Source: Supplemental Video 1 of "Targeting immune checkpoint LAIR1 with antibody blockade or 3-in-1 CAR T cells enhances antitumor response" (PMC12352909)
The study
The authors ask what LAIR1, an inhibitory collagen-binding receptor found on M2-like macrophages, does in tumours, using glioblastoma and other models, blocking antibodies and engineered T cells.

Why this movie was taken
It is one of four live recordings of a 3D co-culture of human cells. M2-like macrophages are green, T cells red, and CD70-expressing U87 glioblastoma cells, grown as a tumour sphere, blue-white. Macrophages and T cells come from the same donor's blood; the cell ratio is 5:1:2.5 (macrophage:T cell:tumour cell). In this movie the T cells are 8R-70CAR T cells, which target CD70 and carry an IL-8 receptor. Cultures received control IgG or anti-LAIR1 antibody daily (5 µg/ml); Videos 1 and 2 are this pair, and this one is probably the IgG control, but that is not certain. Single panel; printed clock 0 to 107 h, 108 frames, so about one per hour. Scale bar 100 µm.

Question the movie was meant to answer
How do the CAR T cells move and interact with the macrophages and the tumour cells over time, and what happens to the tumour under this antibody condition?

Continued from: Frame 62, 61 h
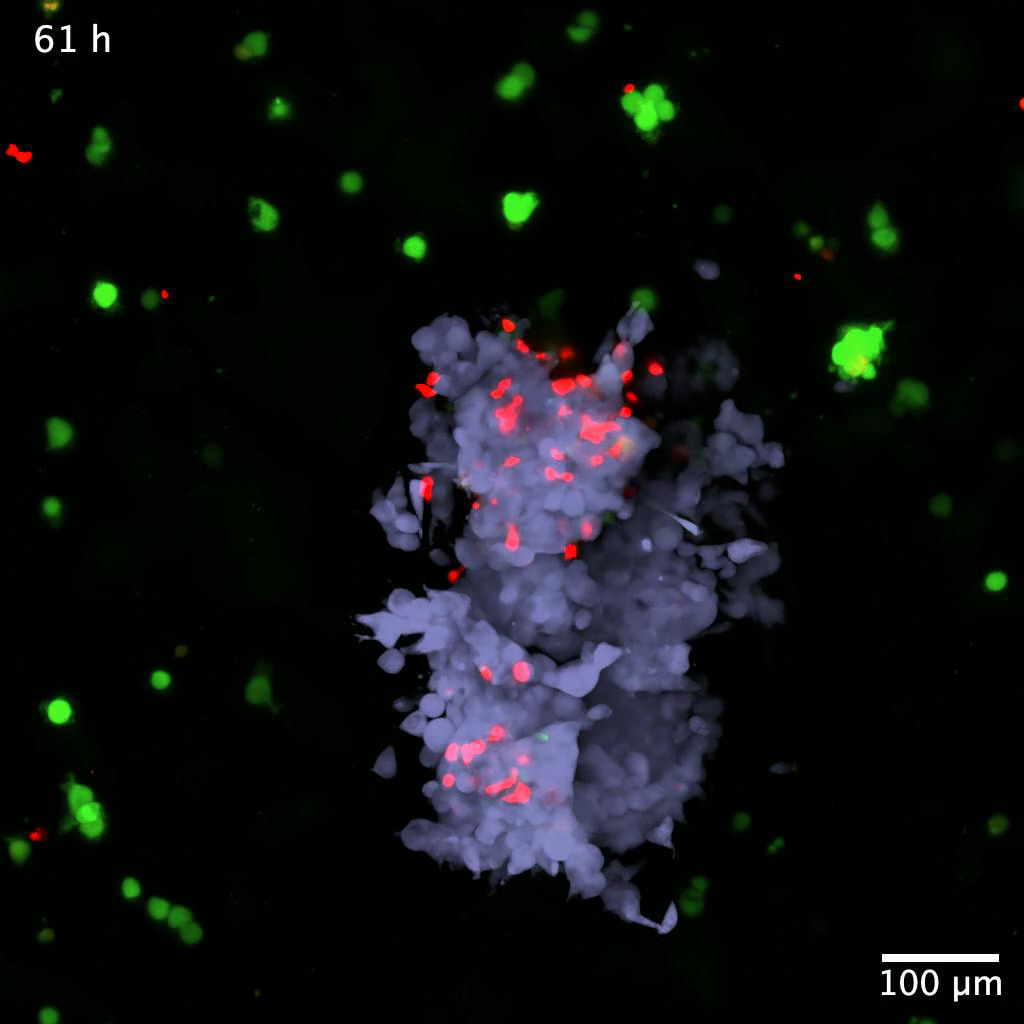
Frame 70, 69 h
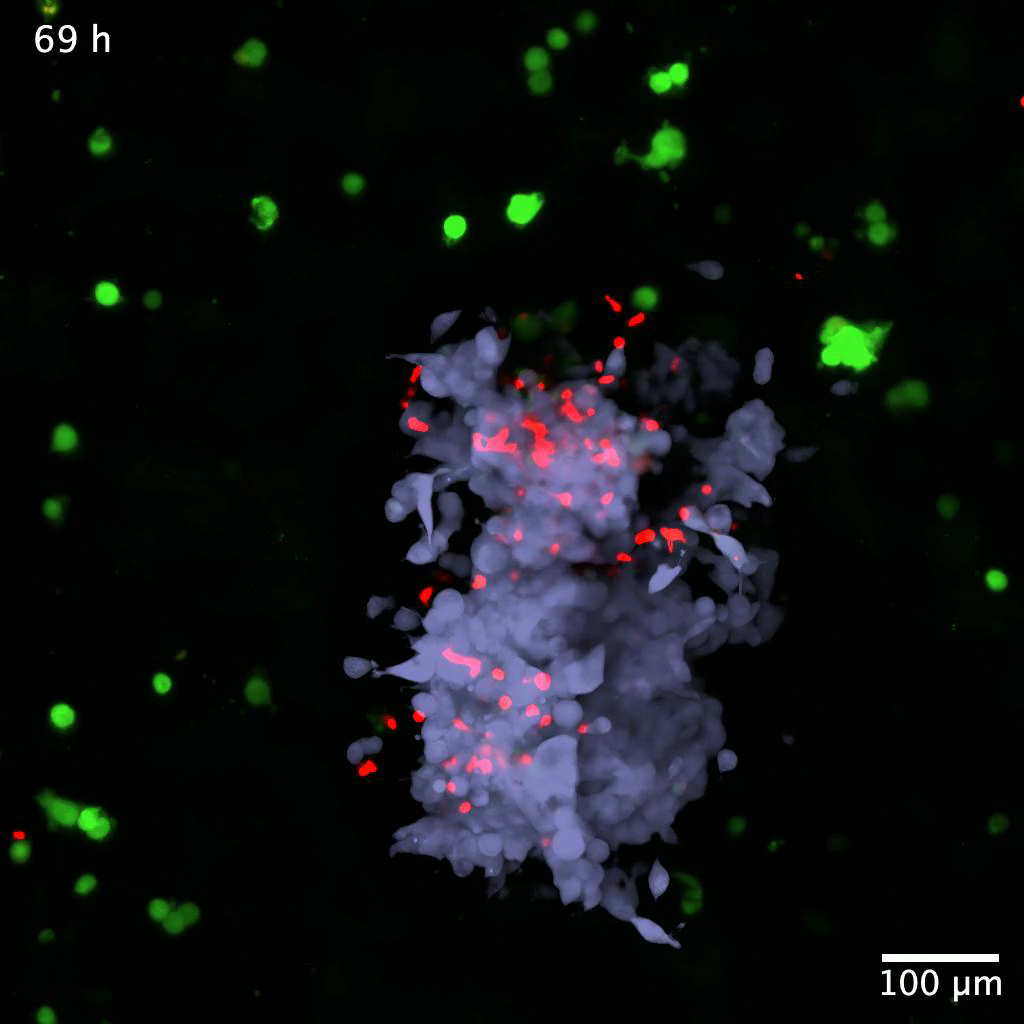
The CAR T cells are widening their attack rather than keeping to two foci. T cells crowd the upper lobe's centre in merged patches by 65–68 h, while the lower-lobe group disperses upward across more tumour cells. From 64–65 h others reach the loosened cells of the rear lobe, and several occupy the gap beside it by 69 h. Its opening may have eased access, although it began before many T cells were visible there. Separate T-cell bodies on the tumour reach about 40 while free ones stay scarce, so the visible free pool cannot supply them all; proliferation, cells emerging from depth or outside the view, and splitting groups are all possible.

Killing remains hard to demonstrate. One branched tumour cell there has T cells beside it from 65 h yet stays intact and lengthens. The upper lobe looks narrower and more single cells lie around the mass, consistent with killing or dispersal. Lower-lobe cells fill in toward the centre by 68–69 h, probably by spreading, though focal depth may contribute.

The inner-edge macrophage's overlap with T-cell signal fades by 68–69 h, leaving faint, patchy macrophage signal; it may be fragmenting or moving deeper. Above the tumour, a macrophage cluster loosens from 62 h, extends a process and shifts about 30 µm toward the tumour, showing these cells can remodel and move.

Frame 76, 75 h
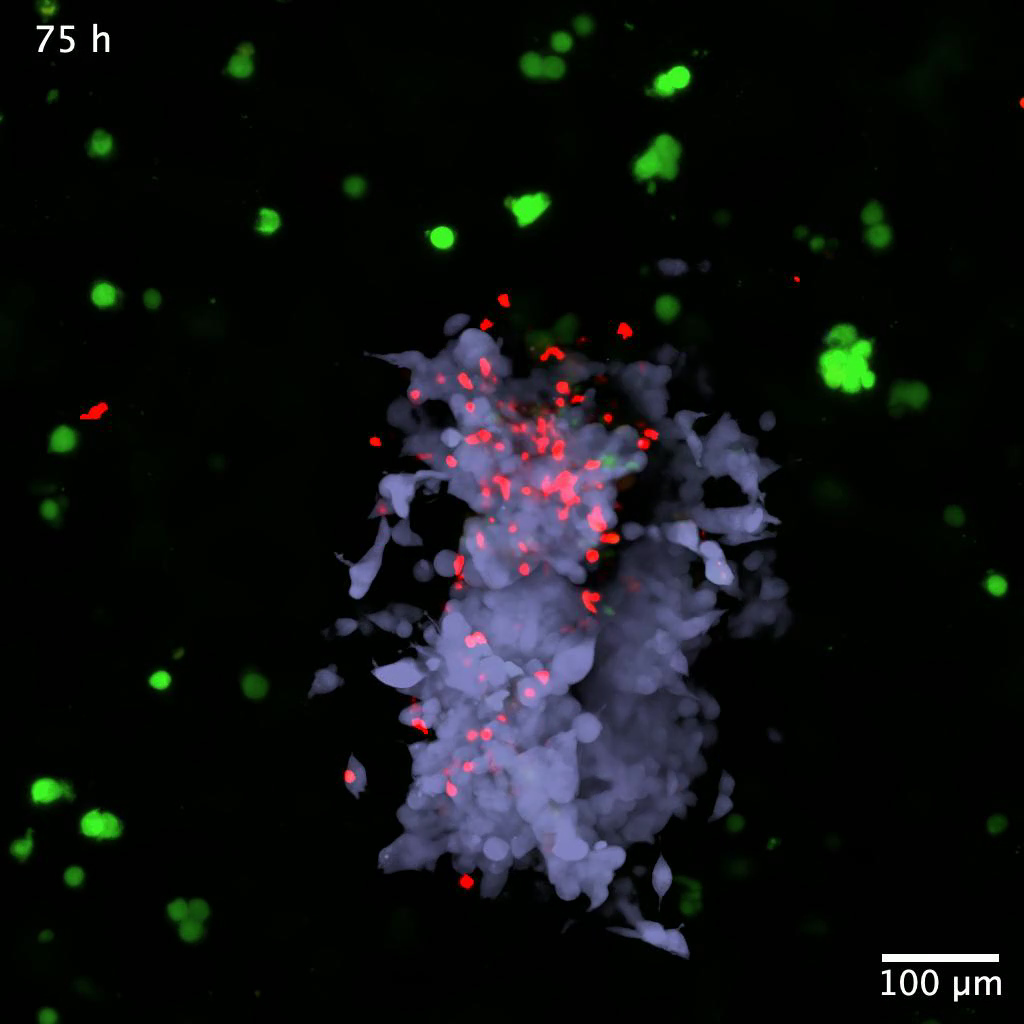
The CAR T cells are now reinforcing the upper lobe more than widening their attack. T cells there turn from merged patches into many small, separate bodies, reaching the lobe's shoulder and lower inner margin by 75 h. Continued recruitment and CD70 retention fit this. Clusters separating could also raise the apparent number, and I cannot follow a division. The lower-lobe T cells thin out, so that focus is less stable than I suggested.

T cells around the loosened cells are mostly visitors. Those in the rear gap disperse by 71 h, and a group beside the upper lobe's outer spindly cells at 72–73 h largely moves on. The tumour cells they contact reshape and shift but stay intact, so brief contact does not visibly kill them.

Patchy macrophage signal re-emerges in the upper lobe at 74–75 h, so its earlier fading was probably movement or depth rather than loss. Away from the tumour, T cells briefly visit a macrophage pair at 71–74 h, and a macrophage cluster retracts its process, so its spreading was reversible.

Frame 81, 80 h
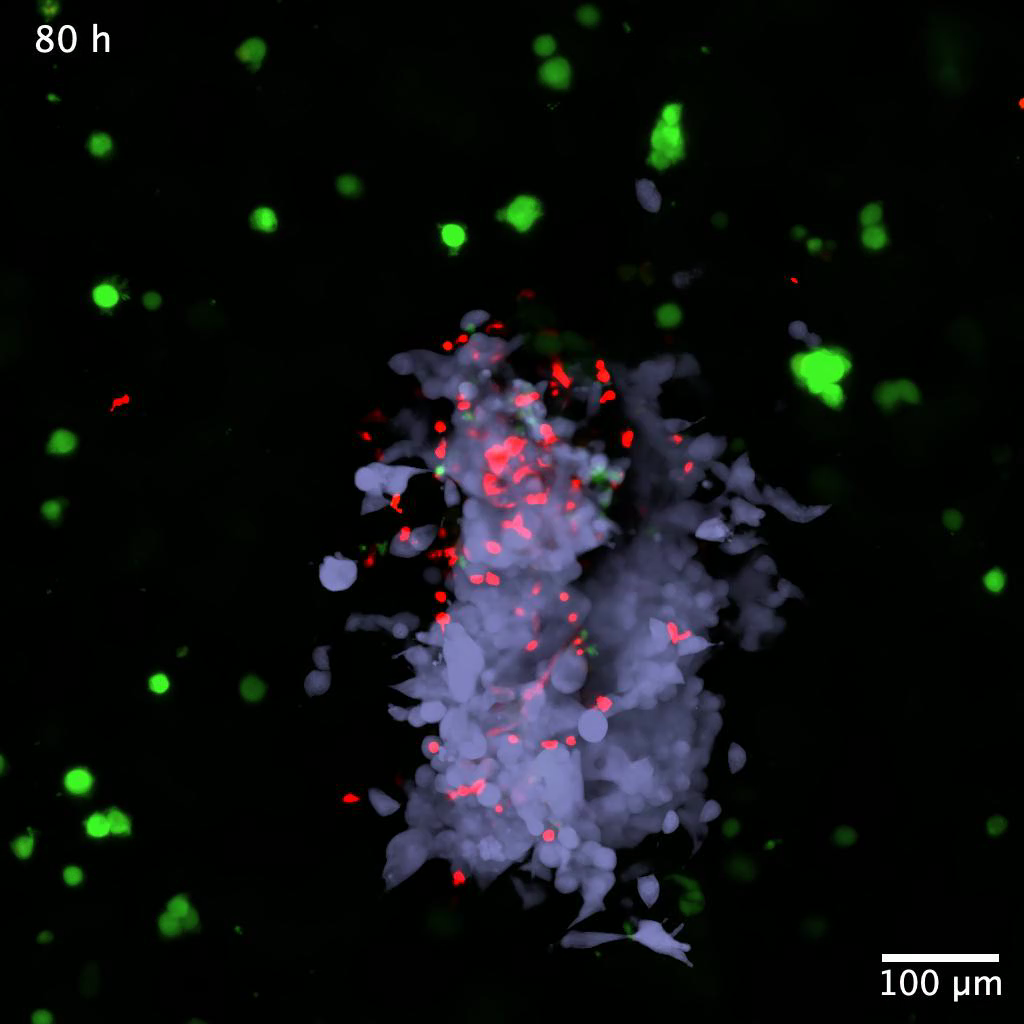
The co-culture now gives its clearest tumour-cell death so far. A spindly cell beside the lower lobe compacts by 76 h, breaks into a cluster of small tumour-labelled bodies at 77 h, and is almost gone by 79 h. That speed and pattern fit apoptosis. The nearest clear T cell is a few cell widths away, so an earlier lethal hit is possible but unproven. A spindly cell outside the upper lobe also rounds up by 77–78 h but stays smooth and intact, so it could be dividing or dying.

CAR T cells keep crowding the upper lobe, line its outer margin, and by 79–80 h thread down the central cleft, with a few on the rear lobe. The upper lobe's top and inner edge become granular by 80 h, suggesting local killing there. Macrophage signal mingles with those granules, and small flecks appear elsewhere on the tumour; macrophages may be engulfing debris, or fragmenting themselves.

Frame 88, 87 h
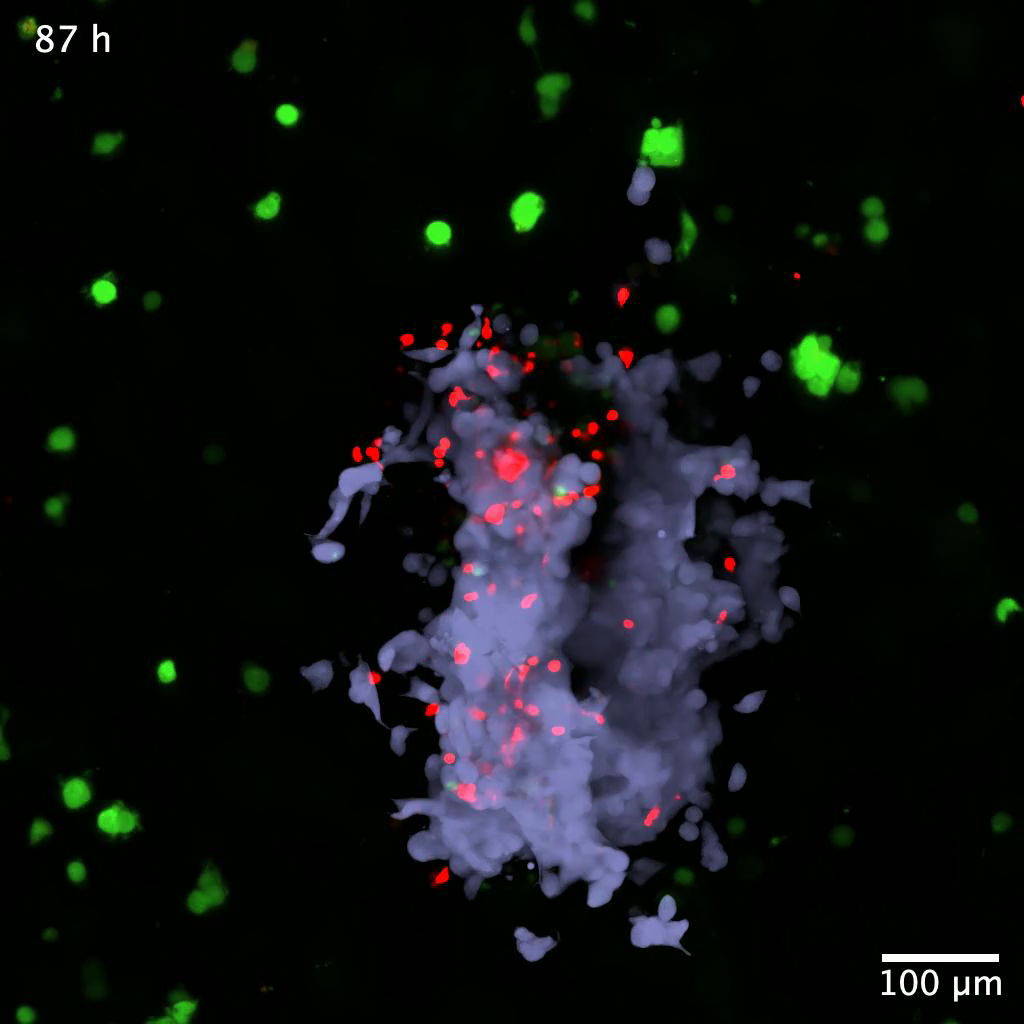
The CAR T cells now give the best candidate for a lethal contact, yet the tumour as a whole absorbs the pressure. Outside the upper lobe, a loose tumour cell has T cells on it or beside it from 80 to 84 h, rounds up, then crumbles into fragments at 86 h and is nearly gone by 87 h. Contact before an apoptosis-like break-up fits T-cell killing, though hourly frames cannot show the lethal hit. At the cleft, a tumour cell that has been round and smooth since before 80 h crumples at 84–85 h and is gone by 87 h with no T cell attached; a delayed hit or failed division could explain it.

The upper lobe's granular inner edge clears to smooth, cobbled cells by 84–87 h, so damage there is at most local. T cells merge into a compact patch in that lobe by 85–87 h, while a looser group builds in the lower lobe around 86 h. Sustained CD70 contact or local expansion could explain the patch.

Other tumour cells seem to divide. Above the tumour, a cell beside macrophages rounds at 83–85 h and is a doublet by 86 h, and a round cell beside the lower rear is a doublet by 87 h, so growth may offset killing. The previously rounded outer cell flattens from 84–85 h. A spindle-shaped macrophage leaves the cluster above the tumour at 82–83 h, so macrophages can still elongate and probably migrate.

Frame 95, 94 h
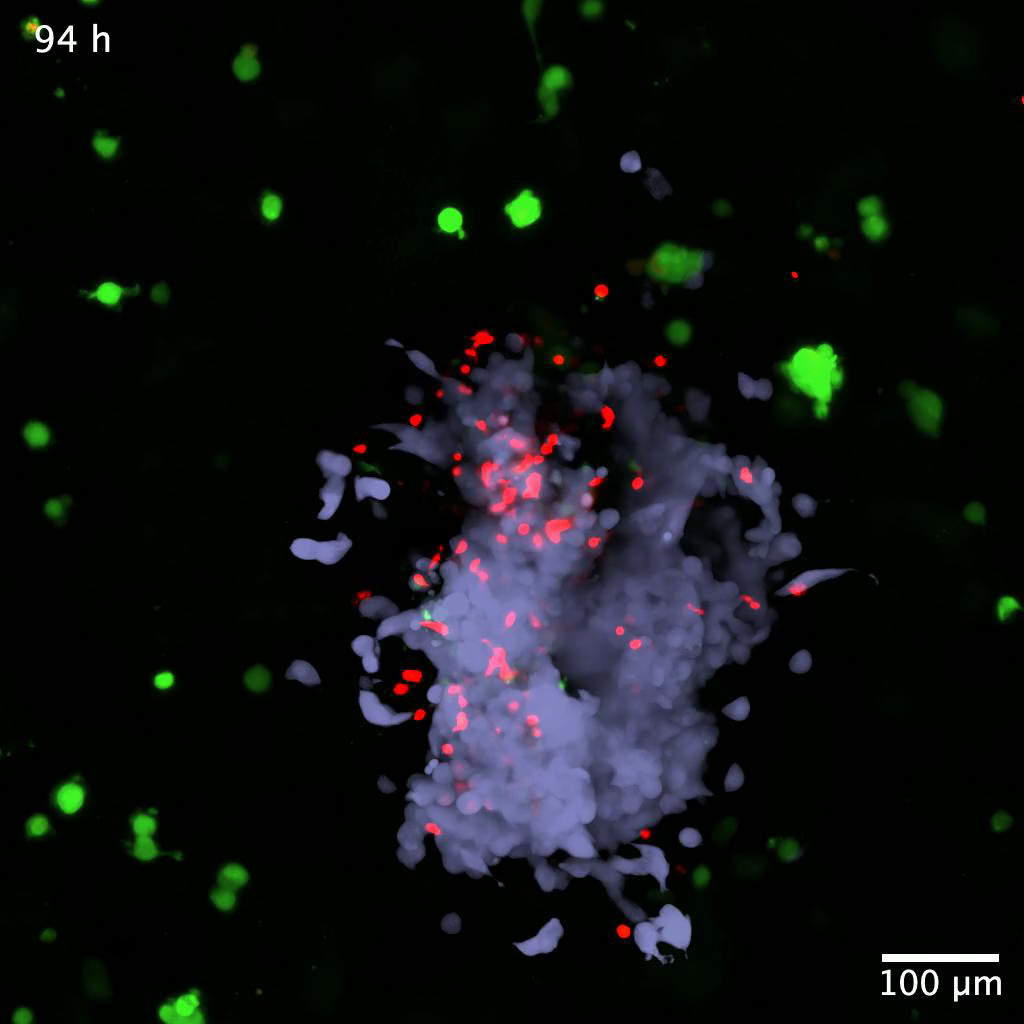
The CAR T cells have intensified their hold on the upper lobe, which now shows its broadest damage. The compact patch opens into many distinct, bright T cells by 92–94 h, packed down to the lobe's waist. The inner-edge tumour cells there, smooth at 87 h, become dimmer and break into small, loosely held bodies by 93–94 h. T-cell killing is the likeliest cause, although debris has cleared there before and focus may add to the dimming. Small tumour-labelled fragments also appear beside T cells at the outer margin around 92 h.

The lower lobe stays cohesive, and its T cells move toward the outer side and waist. Outer spindly cells detach from the upper lobe but stay intact, and one at the rear edge elongates with a T cell on it, so dispersal continues alongside killing. The doublet above the tumour separates into two cells by 94 h, supporting division there.

Above the tumour, a macrophage cluster shifts about 100 µm toward it while its neighbours hardly move, suggesting migration, or local detachment and drift. The macrophage that left it as a spindle has rounded up beside tumour cells, and the cluster meets it by 94 h. A distant macrophage extends thin processes. The macrophage spot in the upper lobe fades again, so its role there remains unclear.

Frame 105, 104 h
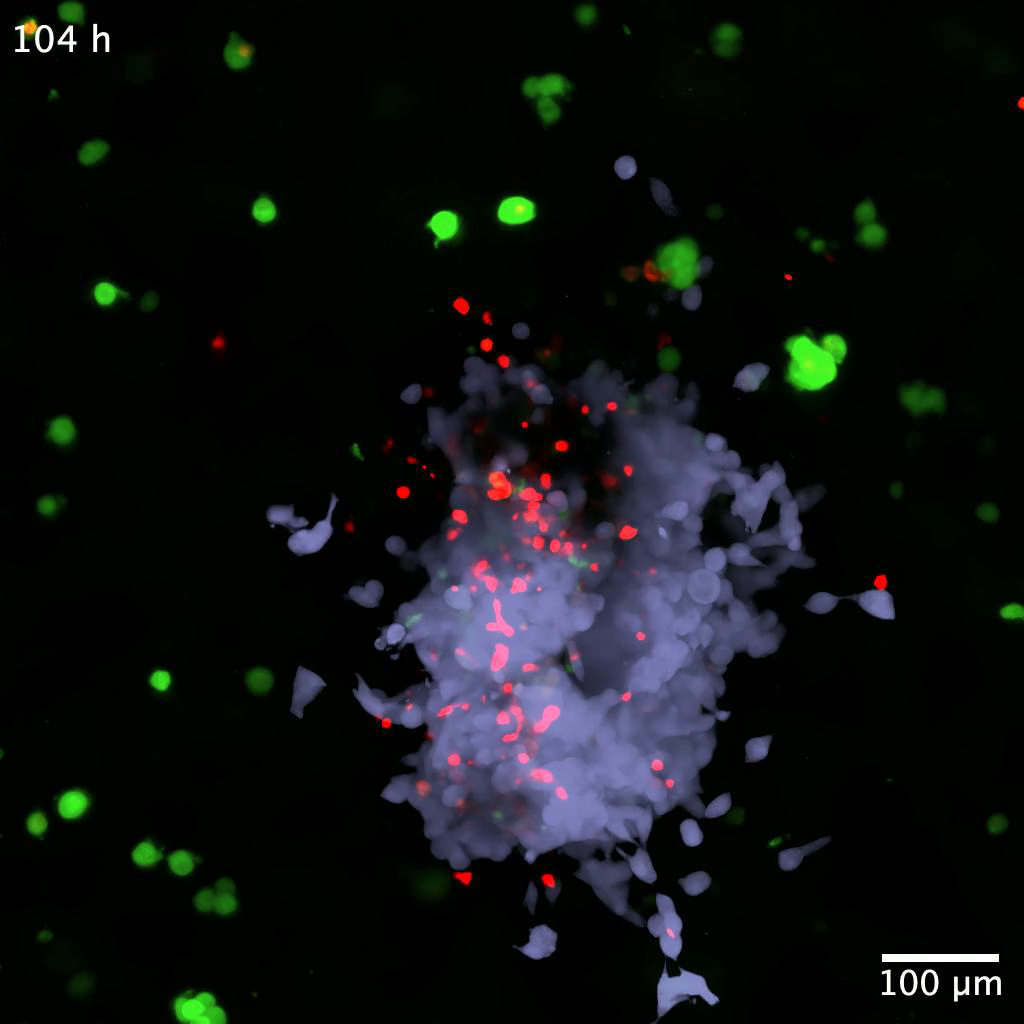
The CAR T cells now appear to be clearing part of the tumour: the upper lobe's damaged centre opens into a cavity. Its tumour cells loosen into small round bodies by 98–101 h, and by 102–104 h most of that core is gone, leaving a thin, dim rim with T cells in and around the gap. Tumour signal in the core falls by roughly two-fifths between 93 and 103 h while the rear lobe's does not. Focus and the frame-to-frame brightness matching could exaggerate this, but the steady, structural loss where T cells were densest makes local killing the best explanation, and unlike earlier damage it has not filled back in.

T cells also shift down through the waist into the lower lobe, some strongly elongated, as if squeezing between tumour cells. That lobe's outer base dims from about 96 h, with T cells there, possibly a second site of loss.

Elsewhere the tumour holds. The rear lobe stays cohesive and spindly cells stream from the lower pole. The outlying rear-edge cell survives with a T cell on or close beside it at almost every hour since 94 h; its tip frays at 97–98 h, then smooths. At 103–104 h its process meets a rounded cell that was already separate, so the resulting bridge is probably contact rather than division. Faint macrophage flecks lie among the cavity debris, so engulfment is possible but unproven.

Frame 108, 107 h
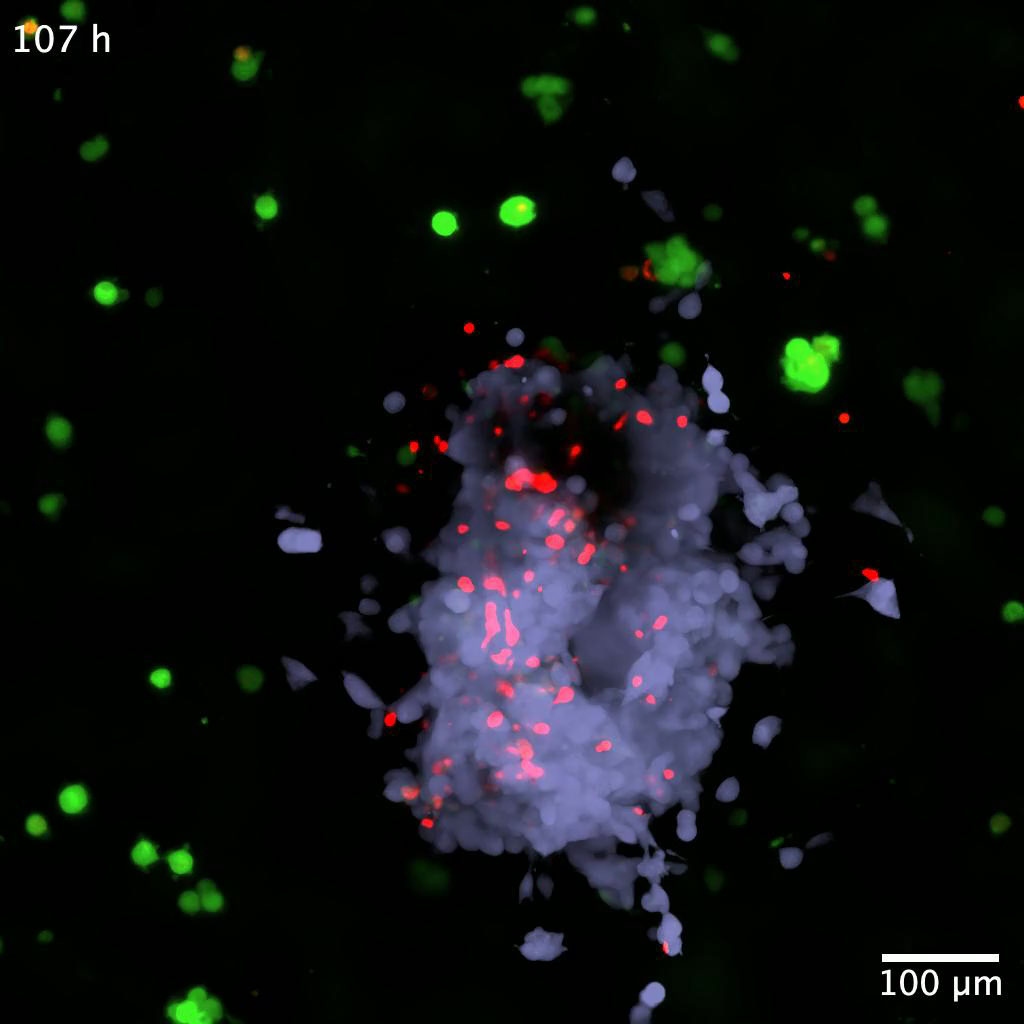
The co-culture ends with CAR T cells still holding the tumour, which survives as a large, cohesive mass. The cavity's deepest part stays open, so some local loss appears lasting, with killing still the best explanation. Its outer wall and floor regain some smooth, connected tumour cells by 107 h, probably by spreading or tissue shift, though focus may contribute; the refilling is slight. The lower lobe's outer base stays dim but its cells look joined, which weakens it as a second site of loss.

T cells stay clustered at the cavity's lower edge, keep elongated shapes in the waist and reach the upper rim and rear lobe. The outlying cell and its neighbour draw together by 105 h until their outlines merge, and the cell survives continued T-cell contact. Other loose cells compact or become two-lobed, suggesting retraction or division. Most macrophages remain outside and the cavity flecks fade, leaving engulfment unproven. Only comparison with the paired condition can show what LAIR1 contributes.

